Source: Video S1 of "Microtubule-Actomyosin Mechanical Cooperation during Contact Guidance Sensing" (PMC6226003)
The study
The authors print or mould collagen cues of different shape and stiffness (flat dense nanolines, sparse single lines, nanogrooves) on polyacrylamide gels. They ask how human carcinoma cells sense aligned matrix, and use drugs to test what parts of the cytoskeleton do in it.

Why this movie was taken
It appears to belong to the basic description of live MDA-MB-231 breast carcinoma cells on flat, densely spaced type I collagen nanolines on compliant gel (shear modulus 2.3 kPa), probably without an inhibitor; substrate and treatment are inferred, not printed. It is a single grey transmitted-light view with no fluorescent marker, so the nanolines cannot be seen, and the paper does not state their direction in this view. The printed clock runs from 00:00 to 01:06 (hour:min) over 34 frames, about 2 min apart. Scale bar 100 µm.

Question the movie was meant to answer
What shape do cells take on soft collagen nanolines, where along their outline do they protrude, and how do shape, orientation and position change over about an hour?

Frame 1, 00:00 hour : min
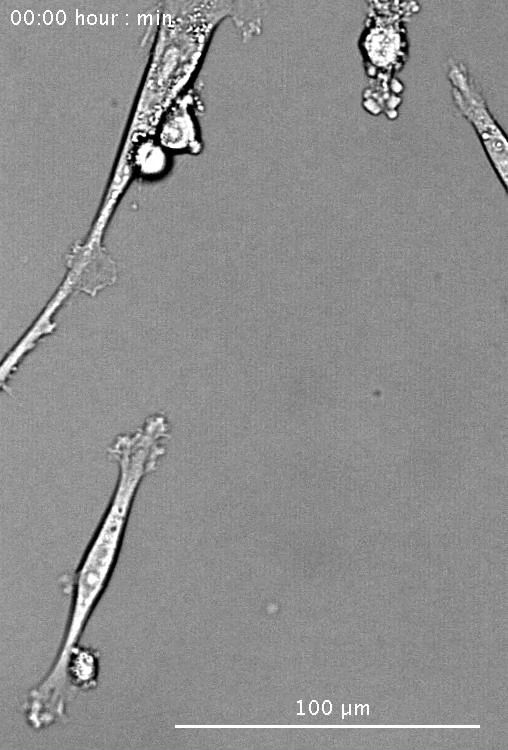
These MDA-MB-231 carcinoma cells grip collagen through integrins, which couple it to actin. Branched, Arp2/3-driven actin polymerisation pushes thin sheets outward, while myosin II pulls on the adhesions and tensions the cell body; microtubules help keep long processes extended. If the substrate is flat collagen nanolines on soft gel, as inferred, adhesions can form and mature mainly along the lines, so protrusion and tension should become biased along one axis. The movie asks whether that bias holds over an hour, and whether protrusion stays at the cell ends.

The cells are already spread and polarised. The lower cell is a spindle about 108 µm long and only some 11 µm across at its nucleus-bearing middle, with ruffled, ragged protrusions at both tips and mostly smooth, taut-looking flanks broken by one small ruffle beside the nucleus, so neither end is yet clearly the front. The large upper cell tapers into a long process, but a thin lamella fans sideways from its shaft and another flares beside its body, showing that lateral protrusion is not abolished. These two share a similar tilt, whereas the cell at the right edge leans the other way, so line direction cannot be read from shape alone. The compact, refractile cells are poorly spread; several bear bleb-like bulges, perhaps from contractility or dying.

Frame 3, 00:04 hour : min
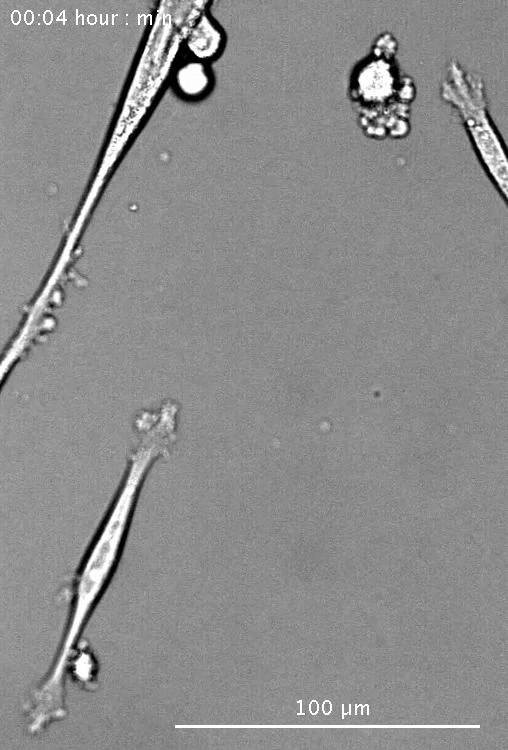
The large upper cell draws its body along its own axis, but more slowly than the two rounded cells riding on its flank. These passengers shift about 29 µm toward the top edge in 4 min, with no slowing in the second 2 min, while a fixed speck stays put, so this is not stage drift. The cell's own interior advances only about 7 µm in the first 2 min, when the passengers go about 14 µm. The passengers are therefore probably sliding along the cell or being pulled by something out of view, and their speed is not its crawling speed. Myosin II contraction toward an out-of-view anchor could account for the body's own advance. The lamella beside its body is lost.

The sideways lamella on the shaft first becomes spiky, then withdraws, leaving small knobs, and the kinked process straightens. That suggests the lamella's lateral adhesions had been holding the bend and then failed under axial tension; lateral protrusion does form here, but this one did not last.

The lower spindle keeps its nucleus nearly in place while both tips keep ruffling, the upper one narrowing and gaining about 6 µm. The blebbing rounded cell moves about 12 µm the opposite way, still compact, so its bulges remain ambiguous.

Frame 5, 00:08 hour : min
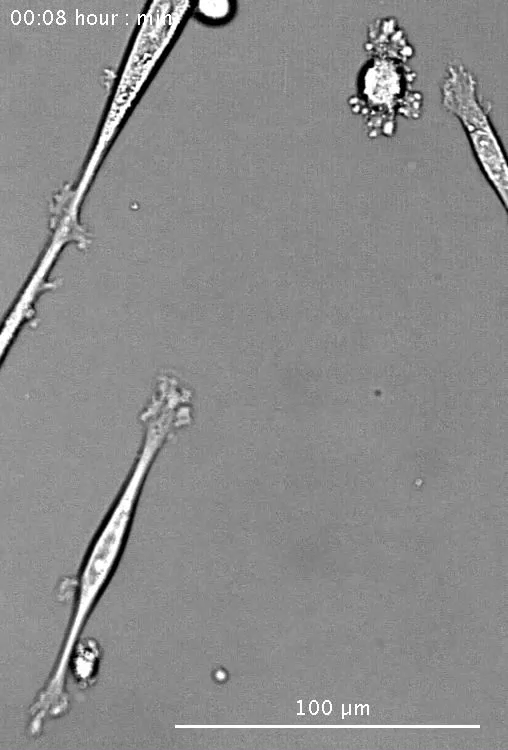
The large cell is protruding sideways again while its rounded passengers still travel along its axis, about 25 µm in 4 min with little slowing. Its own granules advance only about 10 µm, so the passengers keep outrunning the body. A ruffle first appears on one flank of the thin process, then spreads to both, thickening the shaft into a web-like patch where the process bends once more. A bend returning at a new lamella supports the idea that lateral adhesions deflect the tensioned shaft. Local Rac and Arp2/3 activity probably drives the sheet, so lateral protrusion recurs even in a strongly elongated cell.

The lower spindle is becoming asymmetric: its upper tip advances roughly 9 µm and keeps ruffling, whereas the opposite tip holds its position and the nucleus advances only about 3 µm. The cell therefore mainly stretches, though a small ruffle persists beside its nucleus.

The blebbing cell's bulges rearrange within 2 min around a nearly stationary body, indicating an active contractile cortex but not whether it is dying.

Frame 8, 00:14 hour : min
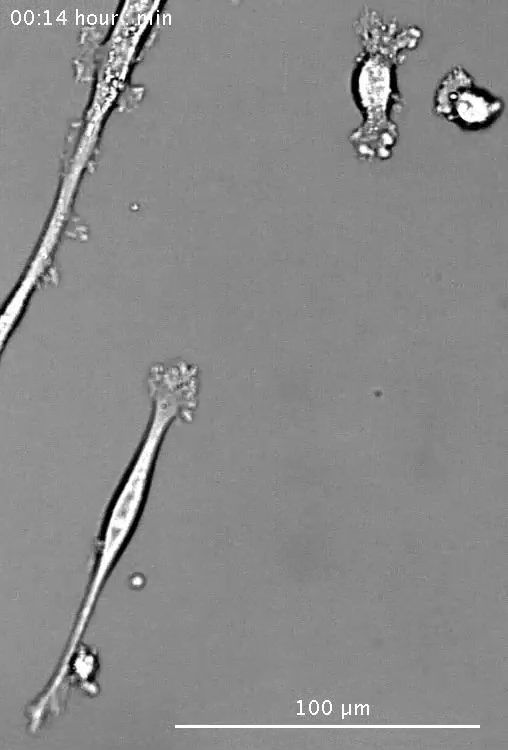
The blebbing cell is spreading, which argues against its bulges being those of a dying cell. Protrusions all around it give way to ruffled sheets at two opposite ends, and its round body then stretches into a short spindle spanning about 50 µm. Actin-driven protrusion is probably winning over cortical contraction where adhesions hold; aligned collagen could set the axis, though spontaneous polarisation could too.

The right-edge cell does the reverse: within the last 2 min its long body collapses into a compact mass beside its still-ruffling tip. An out-of-view rear attachment probably failed and stored tension recoiled.

The lower spindle now translocates its nucleus about 16 µm toward the upper tip, accelerating, while that tip gains only about 4 µm. The other end stays anchored, so the tail lengthens, and the flank ruffle shrinks to a nub.

The large cell's kink relaxes into a smooth curve as its web thins, its body's advance slows, and new flank ruffles appear nearer the body.

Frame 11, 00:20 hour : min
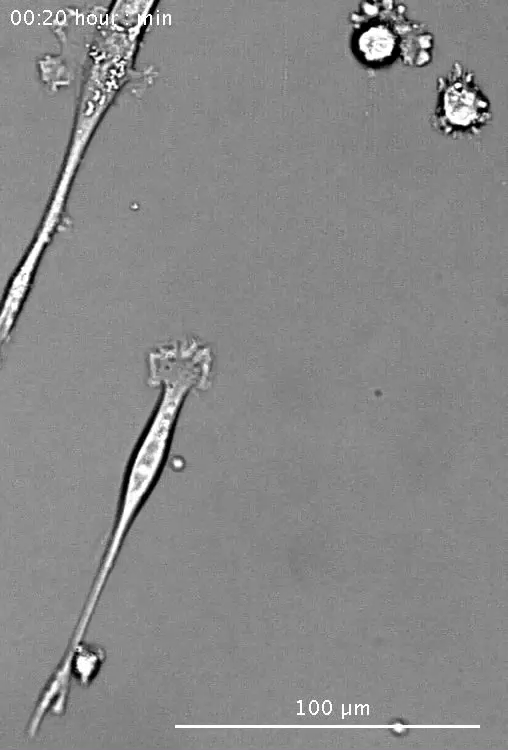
Polarity is consolidating in the lower spindle, while the short spindle loses its own. The lower cell's nucleus moves about 18 µm toward the upper tip, which advances only some 8 µm but widens into a ribbed fan. The opposite tip stays anchored while its ragged sheet collapses into thin, forked strands. Actin assembly is probably concentrating at the front while myosin II tension hauls the nucleus forward and stretches the rear, although the rear adhesion has not yet released.

The short spindle lengthens slightly, then its lower end lets go and it rounds up within 2 min, its body jumping about 12 µm toward the still-ruffling upper end. That suggests weak adhesion at the lost end, and weakens its earlier axis as evidence for guidance. The right-edge cell, already recoiled, now blebs all around.

The large cell's shaft thins and sheds most flank ruffles, but lamellae spread sideways from its granular region, which has widened, so lateral protrusion has shifted there rather than stopped.

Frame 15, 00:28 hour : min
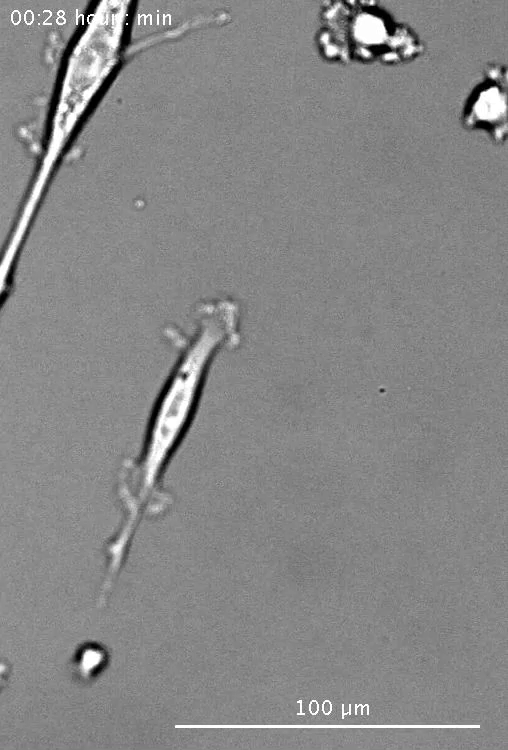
The lower spindle completes a stretch-and-release cycle: its rear adhesion, anchored until now, lets go. Through 00:26 its nucleus moves about 13 µm forward, slowing in the last step, while the tail stays fixed and the ribbed fan advances about 5 µm. Then the tail tip pulls in about 45 µm within 2 min, shortening the cell from roughly 143 to 108 µm, yet the nucleus gains only a few micrometres more. The recoil therefore mostly shortens the tail rather than throwing the body forward. Myosin II tension probably outlasted the rear integrin bonds. The compact cell beside the old tail stays behind. By 00:26 dark vacuoles dot the fan's base and lie just ahead of the nucleus, perhaps macropinosomes formed by ruffling.

Ruffles then appear on both flanks behind the nucleus, and one beside a narrowed front fan, perhaps because falling tension lets Rac-driven protrusion start elsewhere. Tip-only protrusion is therefore not stable here, although the axis holds.

In the large cell, the broad side lamella gives way to a straight strand about 35 µm long, probably a retraction remnant, while the body shifts back toward its process. These changes coincide with a right-edge cell's jump and a focus change, so a shared disturbance or recording gap is possible.

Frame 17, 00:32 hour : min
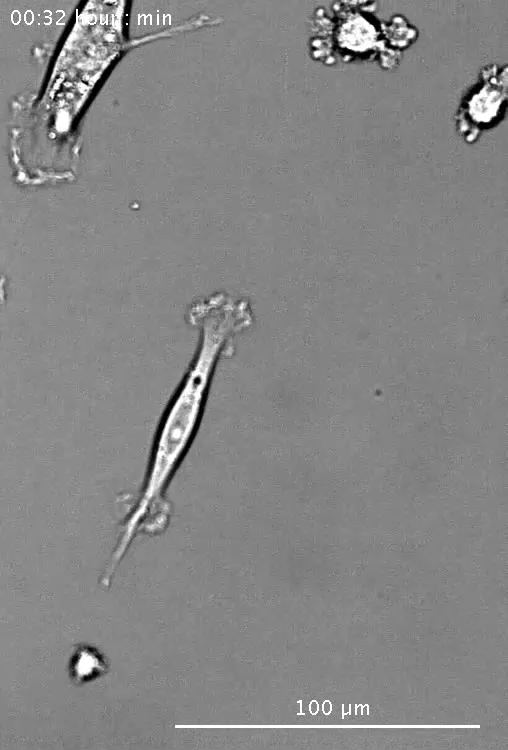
The large cell loses its long process and builds a broad lamella in its place. The taut shaft first turns beaded and ragged, then within 2 min vanishes from view while the body's end becomes blunt and granular. Probably its distant adhesion failed and the slack shaft recoiled into the body, although a tear is possible and one fragment remains at the left edge. The ruffles that flanked its base are replaced by one sheet about 20 µm wide across that end. As in the lower cell, released tension may free protrusion; it is too early to call this a reversed front.

The lower spindle pauses: its fan widens from about 14 to 21 µm, yet its nucleus makes no clear advance. Its tail shortens by about 7 µm, and rear flank ruffles persist. The vacuoles already present before release are strung from the fan to the nucleus at 00:30, and by 00:32 one large vacuole dominates. That suits macropinosomes maturing or fusing, although the blurred 00:28 view hides how they got there.

The two compact cells at upper right keep remodelling their blebs without spreading.

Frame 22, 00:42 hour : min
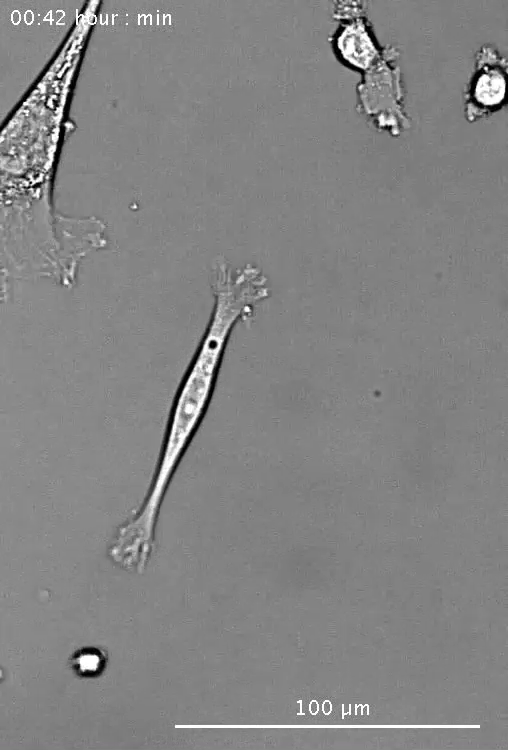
The large cell has reversed its front. The sheet at its former process end surges about 15 µm within 2 min, then slows, gaining roughly 35-40 µm overall while fanning sideways. Its granular, nucleus-bearing body follows by about 30 µm, most of it after 00:36, so the whole cell translocates rather than only spreading, and the opposite end narrows into a tail. Its side strand shortens to a knob, supporting a retraction remnant. Arp2/3-driven assembly probably drives the sheet while contraction brings the body after it; by 00:42 the edge is ragged and nearly stalled.

The lower spindle restores protrusion at both ends. By 00:34 its thin tail is absorbed as the rear flank ruffles merge into a terminal fan, leaving smooth flanks, so the sideways protrusion was transient. The cell re-extends from about 95 to 107 µm while its nucleus creeps some 10 µm toward the upper tip. A single vacuole persists and moves with it.

The blebbing cell at upper right converts one blebbing lobe into a flat sheet by 00:40, probably as adhesion and actin assembly overtake cortical contraction. That sheet tilts opposite to the spindle, so protrusions do not all share one axis.

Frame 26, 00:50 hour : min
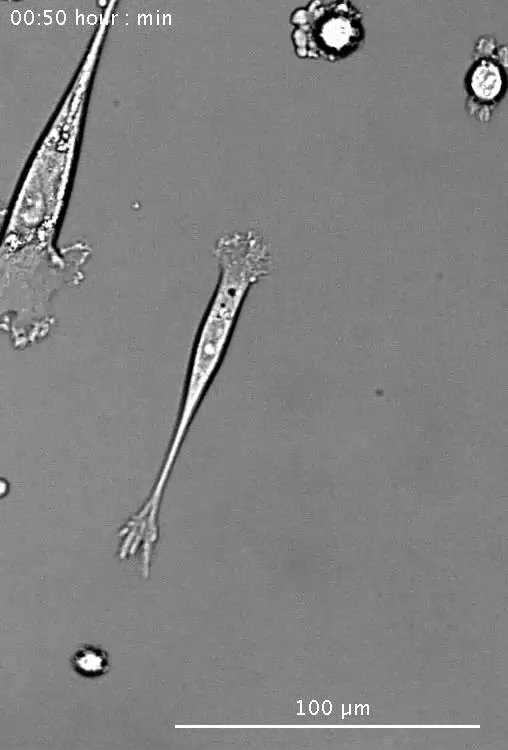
The lower spindle begins a second stretch phase. Its nucleus accelerates, moving about 2 µm in the first 2 min and about 7 µm in each of the last two steps, while the upper fan gains about 10 µm, broadens, then narrows again. The opposite end stays anchored but collapses into finger-like strands, so the cell lengthens from about 107 to 118 µm. As before the earlier release, myosin II is probably pulling the body against surviving rear adhesions. Flanks stay smooth. Small vacuoles appear in the ruffling fan by 00:46 and others behind it by 00:50, strengthening the macropinosome reading.

The large cell's stall was only a pause: its leading sheet surges about 11 µm by 00:46, then slows. Its nucleus follows by roughly 16 µm, while the lateral lobe shrinks, favouring protrusion along its axis.

The upper-right cell first moves toward its new sheet, then loses it, swings toward its opposite protrusion and rounds up with large blebs. Its adhesion was probably too weak to withstand cortical contraction.

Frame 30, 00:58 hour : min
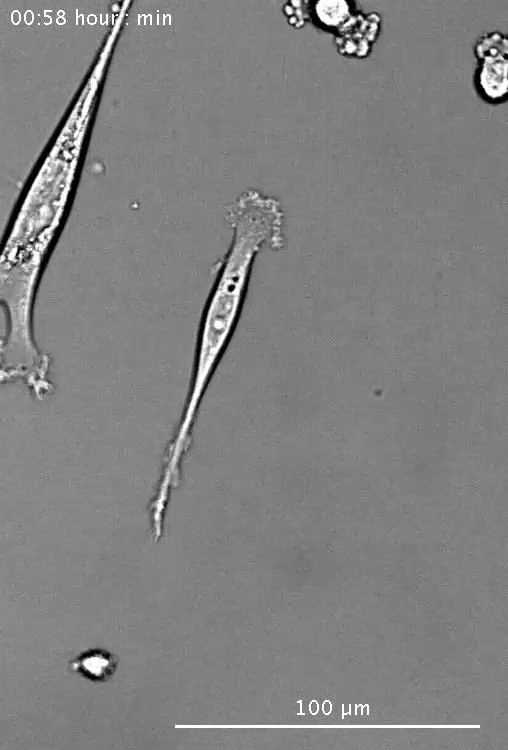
The lower spindle moves from stretching to partial rear release, this time without a violent recoil. Its nucleus stalls, even slipping back slightly, until 00:54 while the front gains about 6 µm and the rear fingers reduce to two strands, then one. The cell lengthens to about 124 µm by 00:56, then its tail tip pulls in roughly 10 µm in 2 min, as the nucleus and front each gain about 5 µm. Stepwise adhesion loss probably lets myosin II tension dissipate gradually. Ruffles spread along the front's neck by 00:54 but mostly withdraw by 00:58; small ones now line the tail, so sideways protrusion recurs near release. The older large vacuole is joined by a second near the nucleus, where small ones had clustered, which would fit macropinosome fusion; small ones remain in the fan.

The large cell's sheet loses its side lobe and narrows into a smooth, concave-edged neck with ruffling confined to its end, which advances about 16 µm. Contractile edges between adhesions probably shape it. The granular body follows only about 6 µm.

The upper of the two upper-right cells rearranges its blebs. The right-edge cell holds small ruffled sheets at two opposite ends until 00:56, then loses the lower one without elongating. The lower compact cell still pushes out and withdraws small protrusions.

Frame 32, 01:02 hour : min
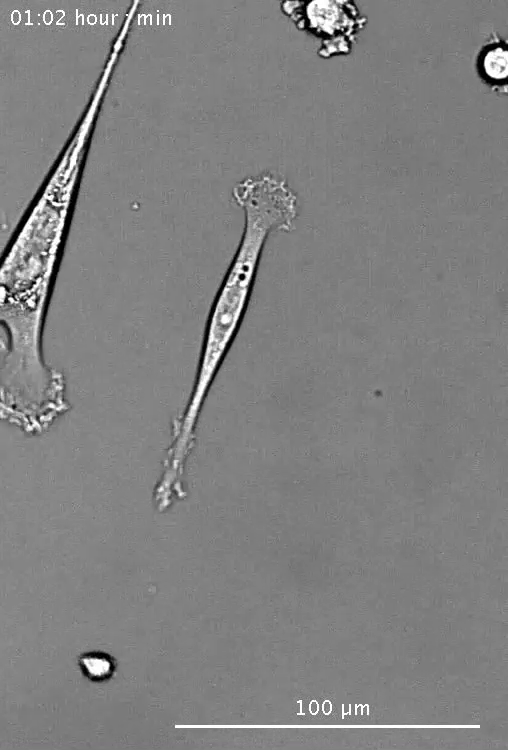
The lower spindle ends its partial rear release and restarts protrusion at the freed end. Its tail tip draws in about 9 µm by 01:00, then nearly stops and broadens into a forked ruffle by 01:02, probably because new adhesions catch and falling tension lets actin assembly resume. The front advances roughly 7 µm as a compact, ruffling fan and the neck's flank ruffles vanish, but the nucleus gains only about 3 µm. The two vacuoles move forward about 5 µm, slightly more than the nucleus, and remain separate, so they show no inward travel or fusion with each other here.

In the large cell, the body now catches up: its granules shift steadily, some 13–15 µm in all, while the front gains only about 3 µm before surging about 9 µm and broadening. The opposite end thins into a taut tail, so its reversed polarity persists, probably with myosin II pulling against a rear anchor out of view.

The right-edge cell loses its remaining lobe and rounds up. The lower compact cell's small protrusion also disappears, so it did not start spreading.

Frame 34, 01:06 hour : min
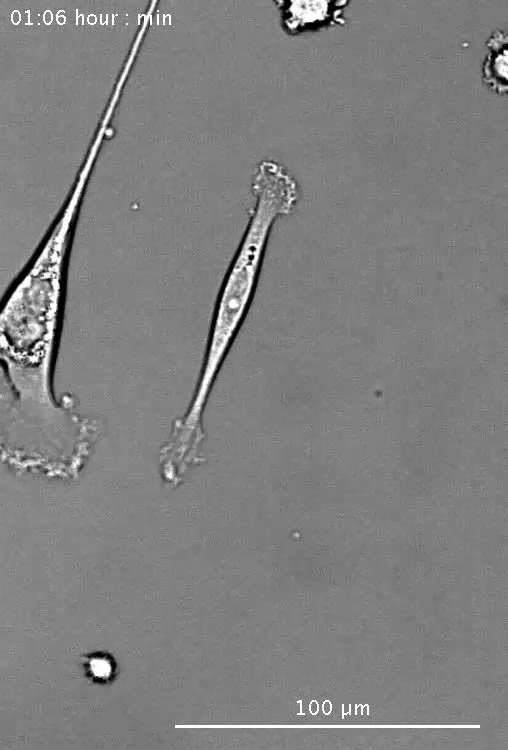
The large cell now advances as a whole. Its sheet gains about 15 µm and fans sideways, while the granular body follows by some 19 µm in two similar steps, so polarity stays reversed. A bead on its tail slides about 19 µm toward the body in 2 min, roughly twice the body's speed. Perhaps the tail is being reeled in as its distant adhesion slips, though the bead could be moving along the shaft on its own.

The lower spindle creeps on. Its nucleus gains about 5 µm, mostly before 01:04, then its tail tip draws in about 8 µm and widens into a ruffled sheet. The freed end's new grip was therefore only brief. The front fan turns spiky, narrows to about 14 µm and re-rounds. The vacuoles advance roughly with the nucleus.

Across the hour, protrusion favours cell ends and the spindle keeps its axis, but flank ruffles recur, often around release. Without visible lines, collagen guidance remains an inference.

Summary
These cells move by coupling actin-driven protrusion to contraction against adhesions. On the inferred nanolines, integrin grip should form mainly along one axis, with myosin II probably supplying the pull. The lower spindle shows this as repeated stretch and release. Its front fan advanced and its nucleus followed while the rear held (00:08–00:26), until the tail recoiled about 45 µm by 00:28 with little extra nuclear movement. It rebuilt protrusions at both ends (00:34–00:42), stretched again (to 00:56), then released in smaller steps (00:58–01:06). Its nucleus travelled roughly 100 µm in all, while fixed specks stayed put.

The large cell first drew its body away from its long process, more slowly than the rounded cells riding on it, with lamellae repeatedly forming along the shaft. It lost that process by 00:32, spread a sheet in its place and migrated the opposite way until 01:06. The compact cells mostly blebbed. One became a short spindle at 00:14 but rounded by 00:20, and a long right-edge cell collapsed at 00:14, so polarity failed when adhesion apparently did.

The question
The movie answers this partly. Attached cells are elongated. The spindle is about 108 µm long at 00:00 and 110 µm at 01:06, after stretching to about 143 µm, and its axis changes by only a few degrees while it moves roughly along it. Protrusion favours the ends (00:14, 00:50, 01:06), but flank ruffles recur in the spindle (00:32) and large cell (00:00, 00:14), so lateral protrusion is less persistent than end protrusion but not abolished. The large cell keeps a similar tilt through its reversal, whereas the right-edge cell leaned the other way at 00:00 and compact cells never held an axis. With invisible lines, few cells and no flat-collagen control, the movie cannot show that collagen sets this axis.

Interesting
1. Flank ruffles often accompany rear release (00:28–00:32, 00:54–00:58). Falling tension might free Rac activity away from the front. Work in another cancer line points to a competing response: in 3D matrix, low membrane tension at the rear activates RhoA and promotes further retraction (PMC6863396). Confidence is low to moderate: there are few events, and some ruffles appear without release (00:00–00:14). Cutting the tail by laser while imaging Rac and RhoA biosensors and traction force would test it.

2. The large cell reverses along nearly its old axis after losing its process (00:32–00:42). The reversal itself is clear. Axis memory could lie in aligned collagen, or in the cell's own microtubules and stress fibres. Labelled lines, and trypsinised cells replated or process-cut on lines versus uniform collagen, would separate these.

3. One compact cell twice turned blebs into sheets (00:14, 00:40) but rounded up again each time (00:20, 00:50). It may sit near a threshold between cortical contraction and adhesion, although recent division or damage could also explain it. The switching is clear, its cause a guess. Imaging actin and paxillin, titrating ROCK inhibition or collagen density, and tracking cells from division would help.

